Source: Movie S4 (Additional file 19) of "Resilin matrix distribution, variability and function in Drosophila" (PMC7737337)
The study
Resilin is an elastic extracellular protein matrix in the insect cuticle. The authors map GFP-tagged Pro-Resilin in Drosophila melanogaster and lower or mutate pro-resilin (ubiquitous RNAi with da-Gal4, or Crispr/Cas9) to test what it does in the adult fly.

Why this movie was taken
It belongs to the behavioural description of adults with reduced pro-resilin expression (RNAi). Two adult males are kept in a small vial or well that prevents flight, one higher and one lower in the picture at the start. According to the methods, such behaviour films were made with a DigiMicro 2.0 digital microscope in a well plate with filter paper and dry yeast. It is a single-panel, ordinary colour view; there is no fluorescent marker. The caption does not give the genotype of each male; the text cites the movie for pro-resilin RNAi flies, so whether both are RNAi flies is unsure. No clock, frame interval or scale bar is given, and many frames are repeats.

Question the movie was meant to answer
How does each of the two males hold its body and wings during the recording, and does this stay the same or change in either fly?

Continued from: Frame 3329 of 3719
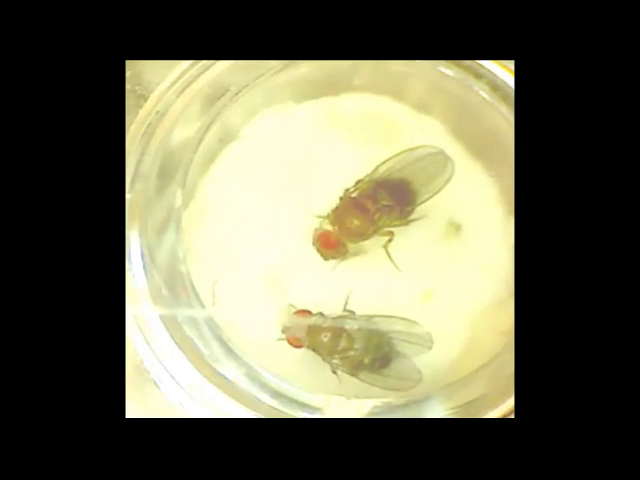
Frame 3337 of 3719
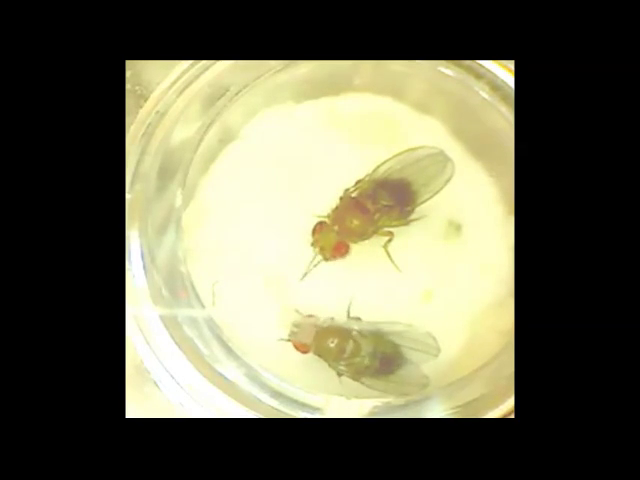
The upper male goes from cleaning its head to what is probably rubbing its forelegs together, which strengthens the head-grooming reading. Its head rolls back level until both eyes show, and two slender forelegs appear ahead of the face, first apart and then meeting at their tips. In *Drosophila*, head sweeps alternate with foreleg rubbing, which clears the debris collected on the leg bristles; no rubbing stroke is resolved here. The neck moves the head while the trunk, bent middle leg and overlapped wings stay put, so the remaining legs carry the body.

The lower male briefly moves the middle leg facing its neighbour, then backs slightly toward the wall. Its wall-side eye turns more into view as the other eye nearly disappears, so the body probably rolls toward its neighbour. The dark abdomen tip ends up more central, yet the wings keep nearly the same V. The parting thus outlasts both the roll and the abdominal bend, as expected of sustained hinge-muscle activity or an insecure fold.

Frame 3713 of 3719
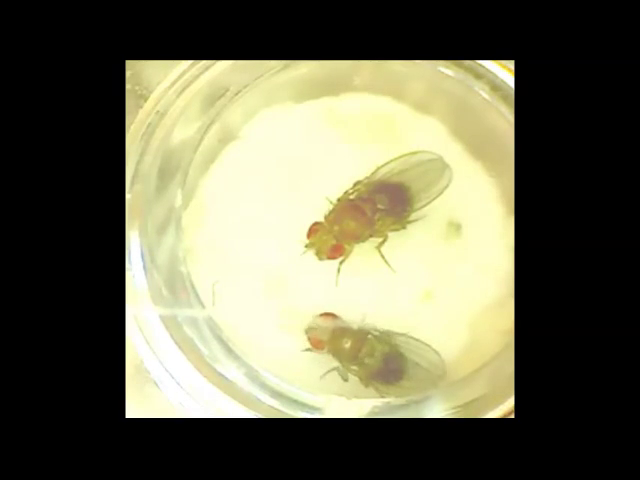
The lower male keeps its V almost to the end while it probably starts to groom with its forelegs, and the upper male finishes grooming and stands again. The lower male first keeps its wings parted and its body still, the tips drawing close once for a moment. It then backs and turns along the wall and draws forward the middle leg toward its neighbour, probably as steps, and both eyes come into view, so head or body has rolled back toward level. From then on the wall-side foreleg repeatedly bends beside the head and stretches forward, at times meeting the other foreleg ahead of the face. For much of this the body barely travels, so rubbing the forelegs or sweeping the head fits better than walking, though reaching for the wall remains possible.

The far wing still shows beside the wall as a second lobe through much of this activity, so the V outlasts both the turn and the foreleg work. Only in the last moments, as the male moves forward again, does the near wing lie farther over the abdomen and the notch nearly close. The hinges can thus bring the wings closer together, as in the brief closing before, but the far wing is partly lost against the wall and a regained fold is not shown.

The upper male rolls its head again above a bent foreleg, levels it with a foreleg extended, then plants that leg beside its head. This alternation supports head grooming and foreleg rubbing. Its wings stay overlapped throughout; neither posture reveals genotype.

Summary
A fly's folded wing rests on a balance between small steering muscles, hinge plates and flexible cuticle, where resilin is known to give elastic recoil. The legs support the body through muscle tone and joint stiffness. Both males began standing with folded wings (frames 1–465). The lower male shifted its stance and probably groomed with its hind legs, then refolded (697–801). The upper male opened its wings in three bouts, probably while grooming, and regained a close overlap by 1385, so its hinges recovered from large excursions. From about 1441 the lower male parted its wings. Hind-leg grooming accounts for many of its openings, first on one wing and then on the other, up to about 2700. After that the V stayed as a resting posture with no leg visibly holding it (about 2729–3337), and one flick of both wings ended back in the same V. Tonic steering-muscle activity or a less secure fold fits this better than grooming. The V lasted through a turn along the wall and probable foreleg grooming, and narrowed only at the very end (3713). The upper male meanwhile kept its fold, moved its proboscis and probably groomed its head (3193–3713). Neither male's body support collapsed.

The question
The movie answers this largely for posture, but not for cause. The upper male stands with overlapped wings in most frames (1, 1905, 2265, 3713), apart from wing openings at 801–1385 (frame 1193 shows parted tips), and always refolds. The lower male changes: its wings are folded at first (1, 1193), then parted in a V from about 1441 almost to the end (1905, 2265, 3337), with brief closer approaches, the last at 3713, where the far wing is partly lost against the wall. Its body often turns, tilts or rolls near the wall, but its legs keep supporting it. In the same paper's other movies, wild-type flies (Movie S7) rest with overlapped wings, as the upper male does, while flies with the held-down wing phenotype (Movie S6) rest with parted wings, much like the lower male later on. Loss of Pro-Resilin is known to cause that phenotype (PMC9539844). The resemblance is suggestive, but the lower male started folded and neither genotype is stated, so the movie cannot tie its V to reduced resilin. Real durations are unknown because frames repeat and there is no clock.

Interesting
1. The lower male's V outlasted rolls, steps, foreleg work and a wing flick, although the same wings had been folded earlier. This could mean tonic muscle activity, or a hinge whose fold is only weakly stable and is lost after grooming. The persistence is clear, the cause is not. Filming genotyped flies while silencing wing motor neurons, and measuring passive hinge recoil in freshly killed flies, could separate the two.

2. The lower male sidestepped abruptly (2193) after the upper male's foreleg reached its wing base (2185). This may be a touch-evoked escape or kick, and the spread wings may be a threat. Confidence is low to moderate, since contact was unresolved and movement had already begun. High-speed side views, or comparing solitary with paired males, would test whether the V depends on a neighbour.

3. The upper male pumped its proboscis and then probably groomed its head (3193–3713), with trunk and wings steady. The mouthpart movement is fairly sure; its purpose, whether cleaning or handling a droplet, is not. Close-up filming with dyed food or dusted heads would help.

